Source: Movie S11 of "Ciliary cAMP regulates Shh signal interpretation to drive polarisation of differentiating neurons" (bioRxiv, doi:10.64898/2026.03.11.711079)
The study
The authors film single newborn neurons in cultured slices of chick embryo spinal cord, and test how the ciliary Shh modulators Smo and GPR161 affect Shh signalling and cell shape.

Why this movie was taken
It is the knockdown case, paired with a luciferase RNAi control in another movie. The differentiating neuron carries shRNA constructs against GPR161 that also express RFP (magenta, marks the transfected cell). It also carries GBS-NLS-KikGR, a nuclear reporter of Gli-driven transcription. KikGR is made green and turns red when photoconverted, so after conversion of the existing pool, green reports newly made reporter. Left: magenta and green merged (overlap white); right: green alone. The opening frame is labelled pre-photoconversion; the last clock reads 14:40, probably h:min. Widefield stacks; non-actin movies were generally taken every 10 min. No scale bar is visible in the two frames checked.

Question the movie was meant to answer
After photoconversion, does green nuclear signal change over time in a GPR161 RNAi neuron, and what does the cell's shape do meanwhile?

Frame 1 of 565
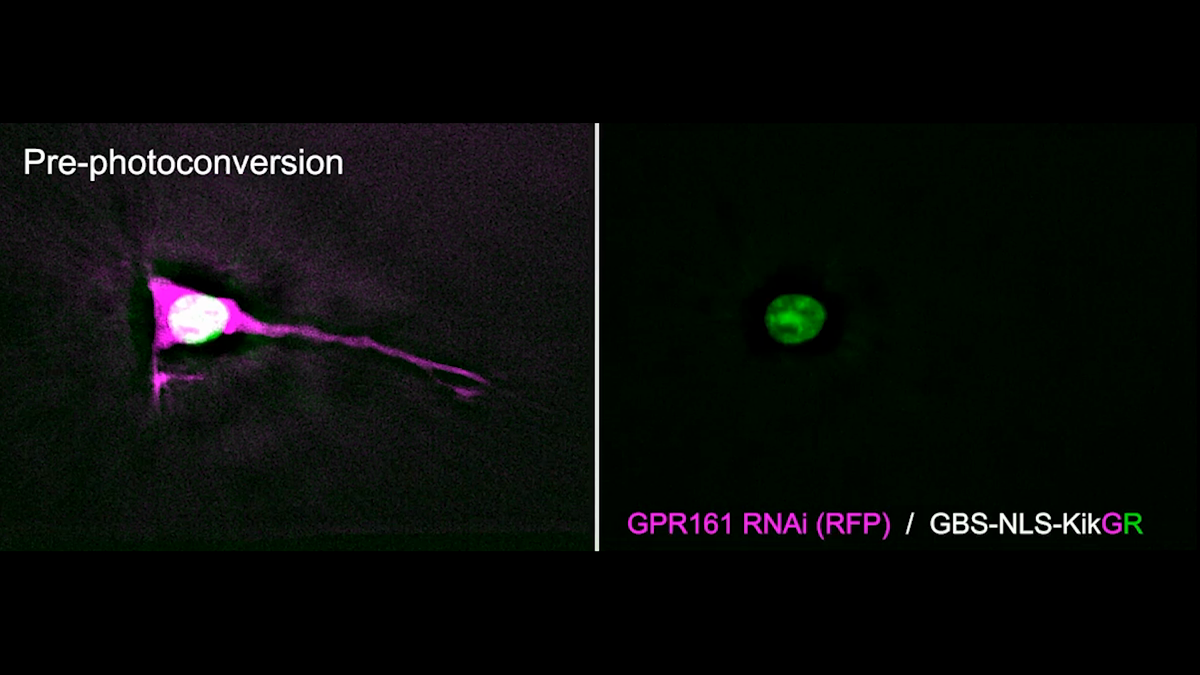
This is a newborn spinal neuron that has already made an elaborate shape. Its wedge-shaped soma, filled with RFP from the knockdown constructs, gives off one long process that forks at its tip, probably an axon with its growth cone. A shorter, branched process runs from the flat opposite face, which may lie along a tissue boundary.

In other vertebrate cells, GPR161 sits in the primary cilium and keeps cAMP and PKA activity high, favouring processing of Gli proteins into repressors. When Shh binds Patched, Smo enters the cilium, GPR161 leaves, and Gli activators can form. Depleting GPR161 should therefore weaken this brake, though neither the cilium nor the extent of knockdown is visible here.

The Gli-binding sites drive KikGR, and its localisation signal holds the protein in the nucleus. Unconverted KikGR already fills the nucleus, sparing darker patches that may be nucleoli, so the cell has transcribed the reporter and accumulated protein. That pool records past activity; it cannot tell us whether Gli is driving transcription now. Photoconversion will reset the readout, so that recovery of the unconverted form reports new synthesis, provided conversion is nearly complete. The experiment asks whether that synthesis continues, and how the neuron's processes behave meanwhile.

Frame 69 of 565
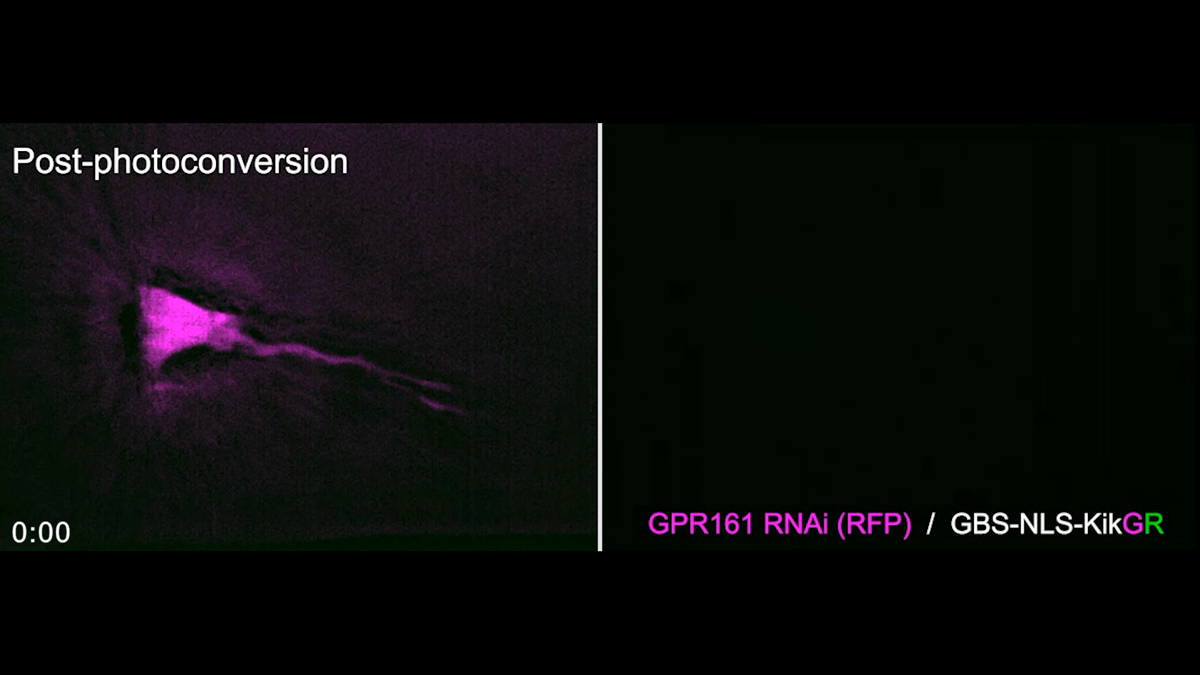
Photoconversion has reset the transcription readout: violet light irreversibly cleaves KikGR beside its chromophore, shifting its emission to red, and no unconverted reporter is now detectable in the nucleus. That sudden loss reflects the light treatment, not a shutdown of Gli activity. Converted protein probably now adds to the RFP signal filling the soma, so brightness there cannot be read as knockdown-construct expression alone. Some bleaching could also contribute to the loss. Reporter that reappears from 0:00 should mostly be newly made, though with a delay for transcription, translation and chromophore maturation.

Before conversion, the neuron had already remodelled its fine processes: its short basal branch became a thinner, curved one, and a slender branch reached out from the forked axon tip. After conversion the wedge-shaped soma and forked axon persist, so the cell has not collapsed. The short process looks fainter, but the image is blurrier, so retraction cannot be inferred.

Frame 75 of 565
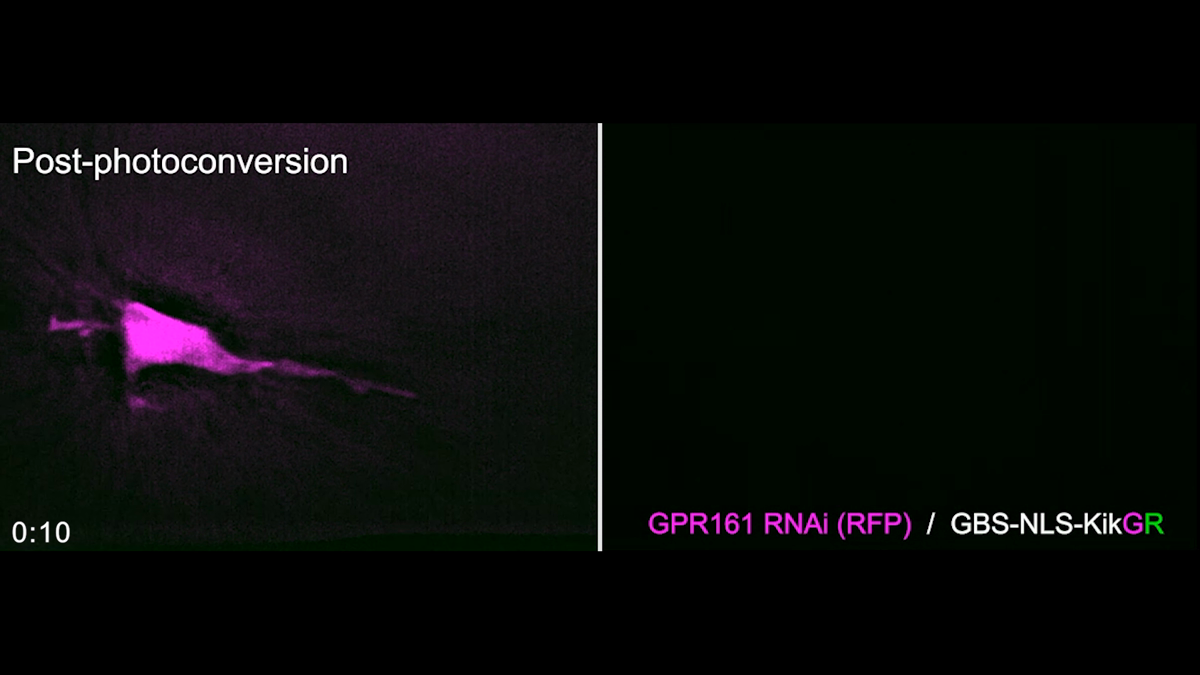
The neuron has not rebuilt a detectable pool of unconverted KikGR ten minutes after conversion. That is expected even if Gli is still driving the reporter, because transcription, translation and chromophore maturation probably take longer than this. The dark nucleus therefore does not yet show low Shh signalling, but it does suggest that little unconverted reporter was left behind.

The neuron shows a new side process: a thin strand with a T-shaped tip leaves the soma's flat face near its upper corner and points away from the axon. It lies elsewhere than the earlier short branch, which persists only faintly below the lower corner, so this is not that branch coming back into focus. Fast actin-driven outgrowth could make it within one 10-minute step, although an existing strand may have entered the focal plane. The soma now tapers more smoothly into the axon, whose visible part is shorter and no longer forked. A growth cone can withdraw a branch this quickly by losing actin support and adhesion, but the tip may also have left the focal plane. The whole cell shifted and sharpened in the same step, so the brighter soma probably reflects refocusing rather than new RFP.

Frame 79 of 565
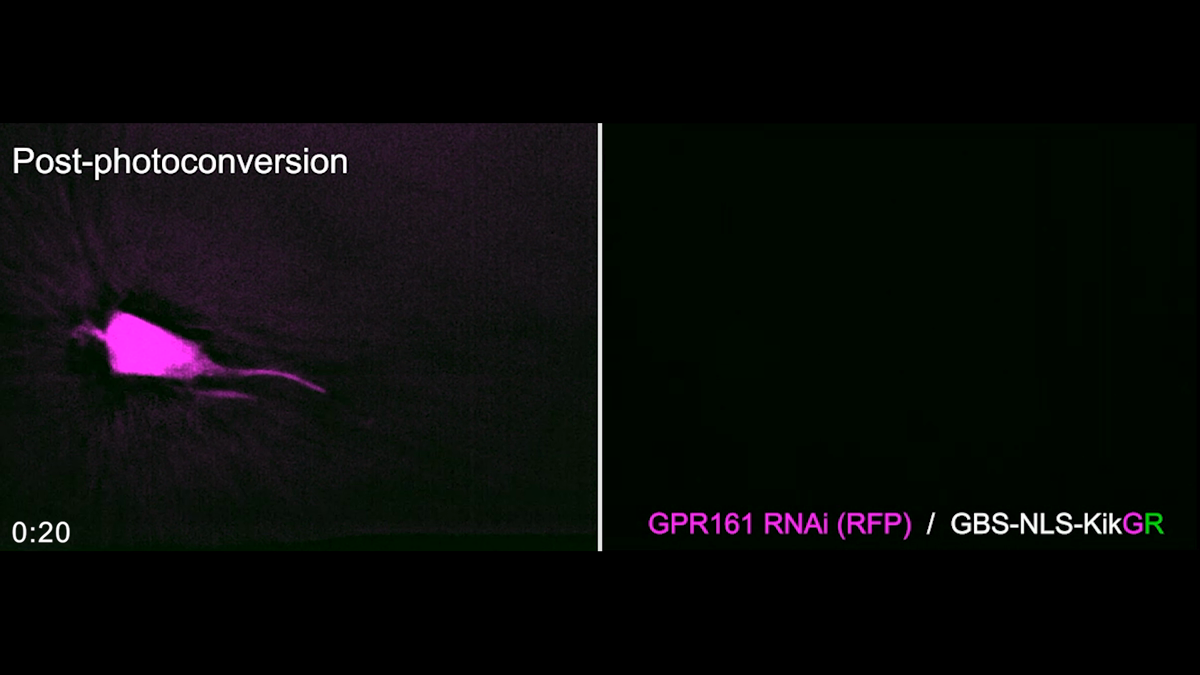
The neuron appears to be drawing in at both ends, probably through actomyosin contraction and loss of adhesion at the process tips. The visible axon is shorter again and now thin and curved, while the new side process has become a stub close to the soma's flat face. The soma has shifted only slightly toward that stub, too little to account for the shortening at either end. Its lower corner has pulled in, leaving a more compact cell body, and the faint branch below that corner is no longer visible.

A second shortening in a row makes real axon withdrawal more likely than a single lapse of focus, but a tilting slice could still hide the tips. A slender segment beside the axon, with no visible link to the soma, may be a branch partly out of focus or another cell's process. Stress from the violet light could contribute to the withdrawal, and this cell alone cannot tie it to GPR161 loss.

Unconverted KikGR remains undetectable at twenty minutes, still too early to judge Gli activity.

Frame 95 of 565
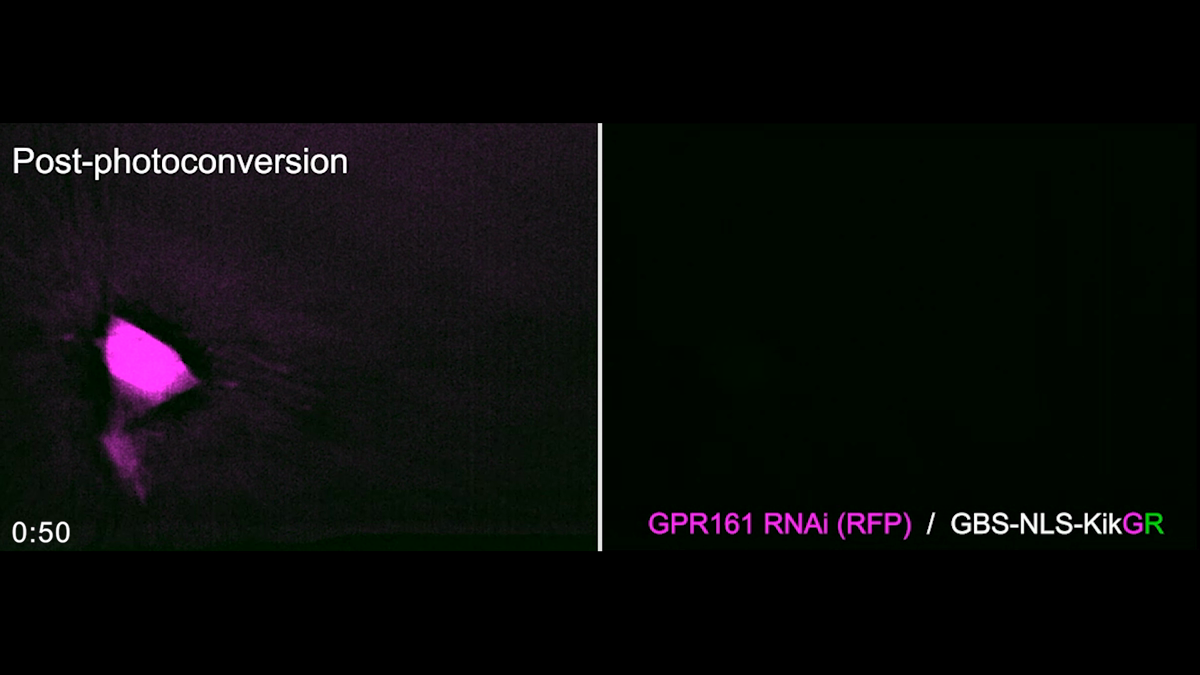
The neuron loses its visible axon while pushing a broad process out of its lower flank. The axon reached at least as far at 0:30 as at 0:20, but was thinner and fainter, with a gap before its tip. At 0:40 it was a thread, and only faint traces remain now. This corrects my account of steady withdrawal from the tip: thinning, and perhaps breakage, fit better, though loss of focus could exaggerate both. The side process on the flat face has faded similarly.

At 0:40 the soma's lower corner put out a faint strand toward the detached segment, suggesting that segment belonged to this cell. Within the next ten minutes a much wider process appeared there, narrow near the soma and flared beyond it. Actin-driven protrusion, with cytoplasm flowing in, could probably do this so quickly, although a neighbour coming into focus is possible. Whether GPR161 loss or light stress destabilised the axon is unresolved.

Unconverted KikGR is barely above background over the soma and has no distinct nuclear outline, so new reporter cannot yet be claimed.

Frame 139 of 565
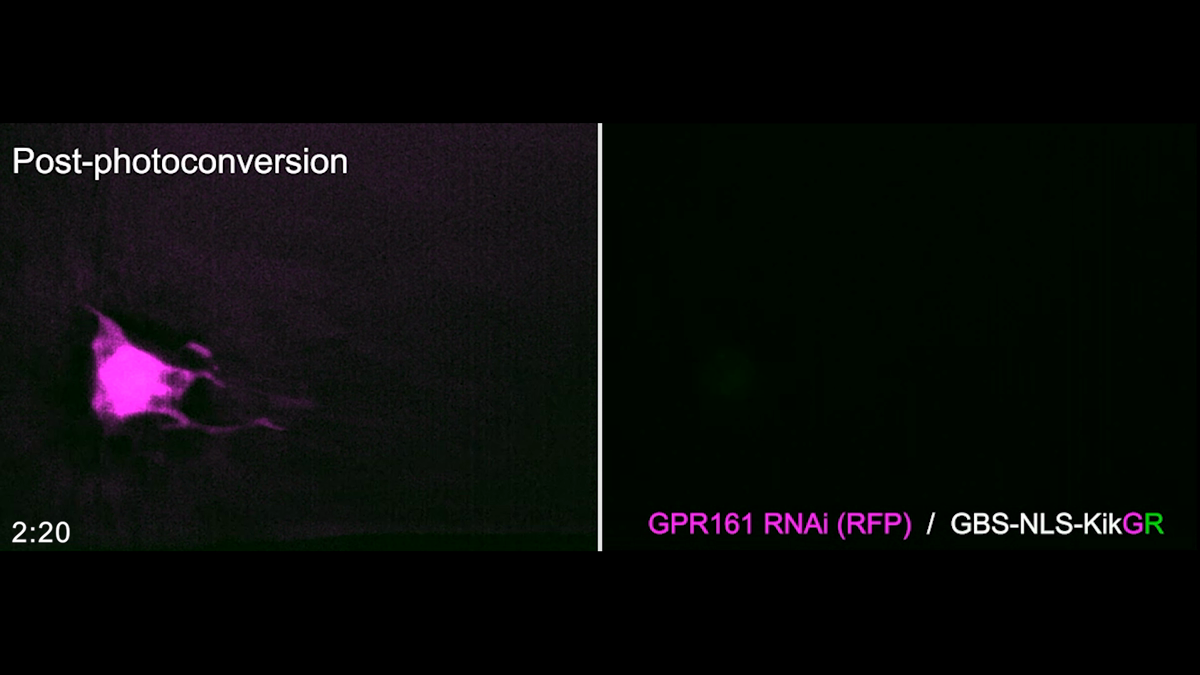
The neuron has begun to rebuild a trace of unconverted KikGR. A weak signal lay over the soma by 1:00, gathered into a compact spot by 1:40, and now overlies the soma's bright, probably nuclear core. A lag of one to two hours fits transcription, translation and chromophore maturation, so Gli-driven expression has probably continued, although refocusing of residual protein could contribute at this level.

The neuron also grew a process again from its former axonal pole, starting by 1:00, as the lower flank process thinned and later appeared only faintly. By 1:20 the new process was long, with a splayed, growth-cone-like tip, which had become compact by 1:30. By 1:50 several thin strands ran from this pole, and they have since shortened or broken up; one fragment now looks detached. Gaps have opened between their bases, and the opposite corner has extended a pointed process. Actin-driven protrusion and weak adhesion probably underlie this turnover, though focus may hide connections. GPR161's role remains unresolved.

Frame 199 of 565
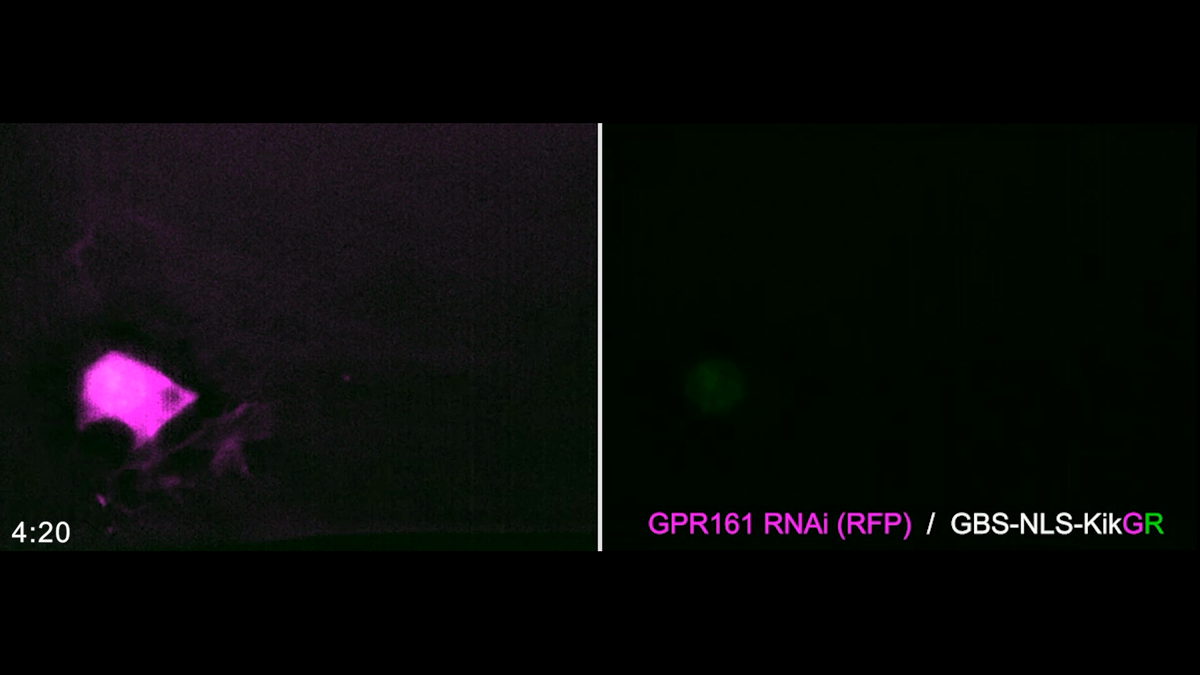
The neuron is still making reporter: the unconverted KikGR summed over its nucleus has risen roughly threefold since 2:20, from a trace to a clear, though still dim, round nucleus. The rise continued while the soma's outline changed repeatedly, which makes refocused residual protein less likely and strengthens the case for continuing Gli-driven transcription. Because the protein accumulates, this shows that synthesis outpaces loss, not that Gli activity is increasing. This cell alone cannot credit the rate to GPR161 loss.

The neuron has not settled on a stable axon. Its soma was compact by 2:40. A thin process stood at the axonal pole at 3:00, was missing at 3:10–3:20, was back at 3:30, was missing again at 3:40, and stood straighter and thicker-based at 4:00; the pole now ends in a bare point. A branched process joined the lower flank by 3:30–3:40; now only faint branches lie beyond it, and a rounded hollow has opened in the soma's edge. Rapid actin-driven extension without lasting adhesion or microtubule support could explain this, though shifting focus probably hides some connections.

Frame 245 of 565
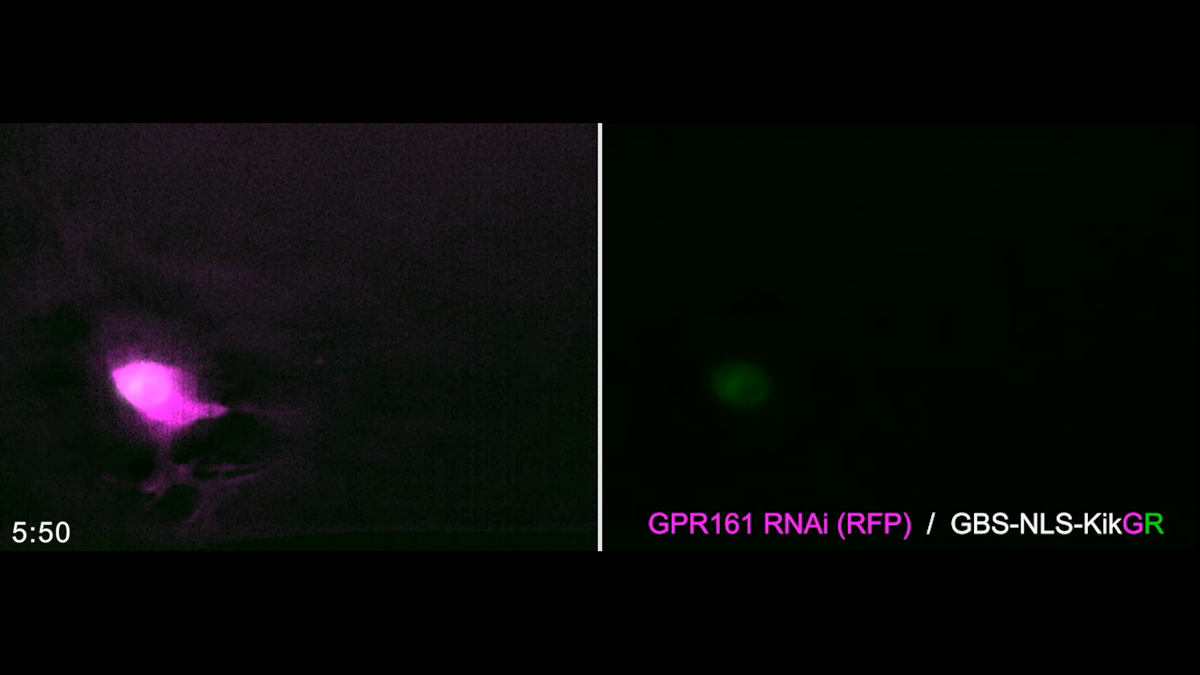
The neuron is still accumulating newly made KikGR: the unconverted signal summed over its nucleus is roughly 70–100% higher than at 4:20, with patchy internal contrast from about 4:30. The nucleus has also become more oval, so packing and focus could alter its apparent brightness, but the steady rise in the summed signal fits continuing Gli-driven synthesis.

The soma has become narrower, losing the corner that bordered its edge hollow by 4:50. A round RFP-free space near the axonal pole sharpened by 4:50, had only a thin outer rim at 5:00, looked open to the edge at 5:20 and is gone now. It could be a vacuole that collapsed or discharged, or a gap enclosed by folded cell edge; the movie cannot separate these. A pointed process has since extended from that pole, with a faint strand beyond it.

A lower stalk, visible from 4:50, now links the soma to the branched process. This strengthens the case that those branches belong to this neuron, and that poor focus hid some earlier connections. Both sites probably grow by actin-driven protrusion, still without one stable axon.

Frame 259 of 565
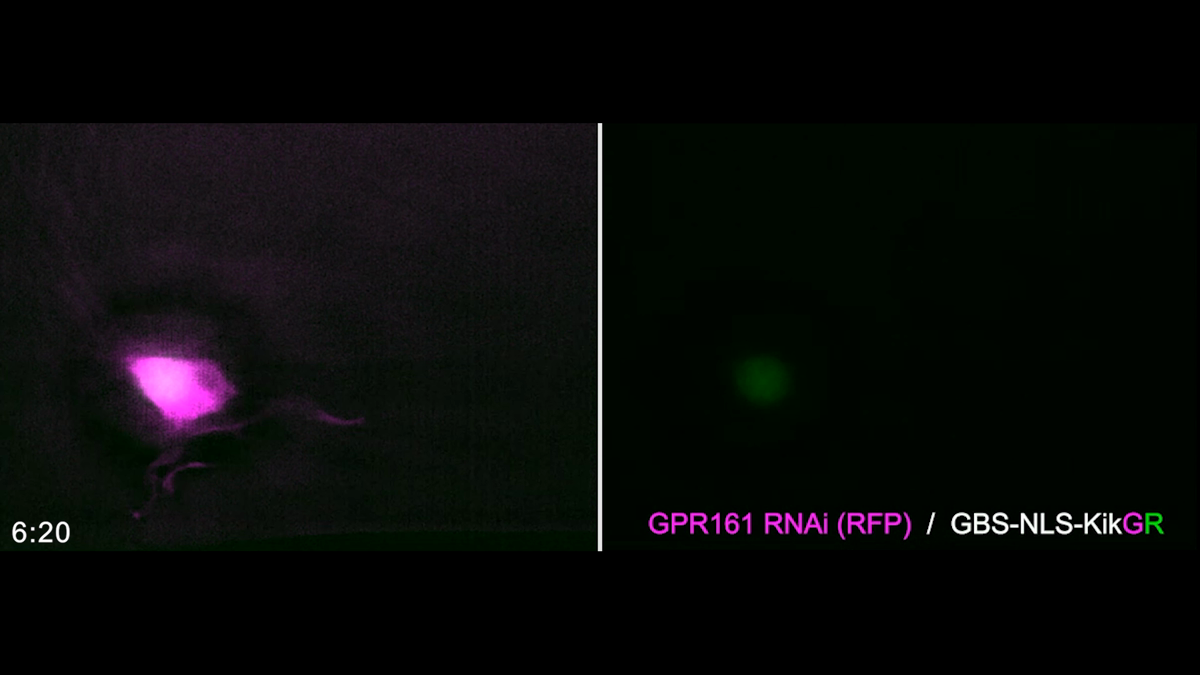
The neuron now carries a long, thin process again, and its soma has begun to move. The faint strand at the axonal pole at 5:50 was a distinct process by 6:00, suggesting that focus had hidden part of it. Its tip lay farther out at 6:10, then fell back slightly, as an exploring growth cone can do. Its link to the soma was lost from view at 6:10; it now runs beneath a blunt axonal pole toward the lower branches, so the two may share a stem.

Between 6:10 and 6:20 the soma and nucleus shifted together toward the axonal side, while the lowest branch tip stayed in place. That argues against simple slice drift and suggests the cell body was pulled or pushed, probably by actomyosin and microtubule motors, as the lower branches thinned.

Unconverted KikGR lies in a rounder, smoother nucleus whose peak has not brightened, but the signal summed over it is about a tenth higher than at 5:50. Reporter accumulation therefore probably continues behind the softer focus, though half an hour is too short for a rate.

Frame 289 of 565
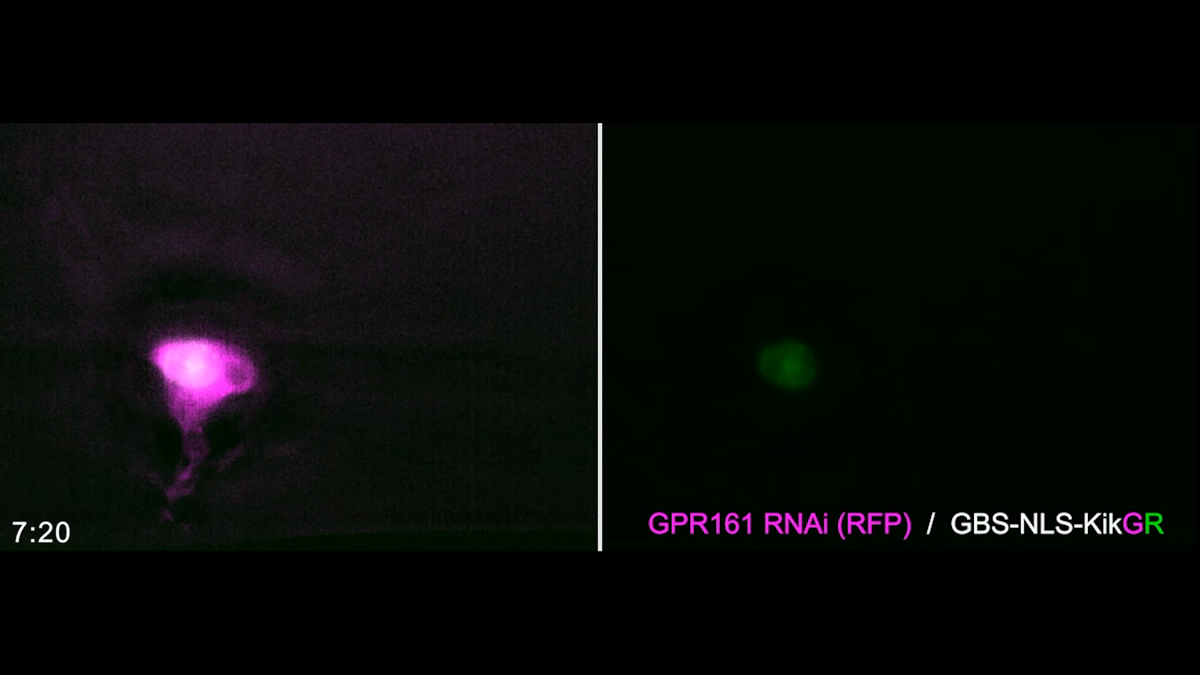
The neuron has withdrawn or lost from view its long side branch and now tapers into one lower process. At 6:30 the long process and lower branches met on a stem just beneath the soma, supporting the shared origin I suggested. The long branch was a short, bright segment by 6:40 and a thin strand by 6:50. Fainter branches appeared at 7:00 but blurred by 7:10, so focus hides part of the arbor. Meanwhile the soma's lower edge drew into a cone and its pointed far corner rounded off, probably as actomyosin and microtubules redirected cytoplasm into the stem.

A round RFP-poor space near the former axonal pole, distinct by 6:50, persists within the soma. Its enclosure by cytoplasm now favours a vacuole-like compartment over an edge gap, though a fold remains possible.

The nucleus holds slightly more unconverted KikGR than at 6:20, with patchy contrast. Sharper focus could contribute, but continued Gli-driven synthesis still fits.

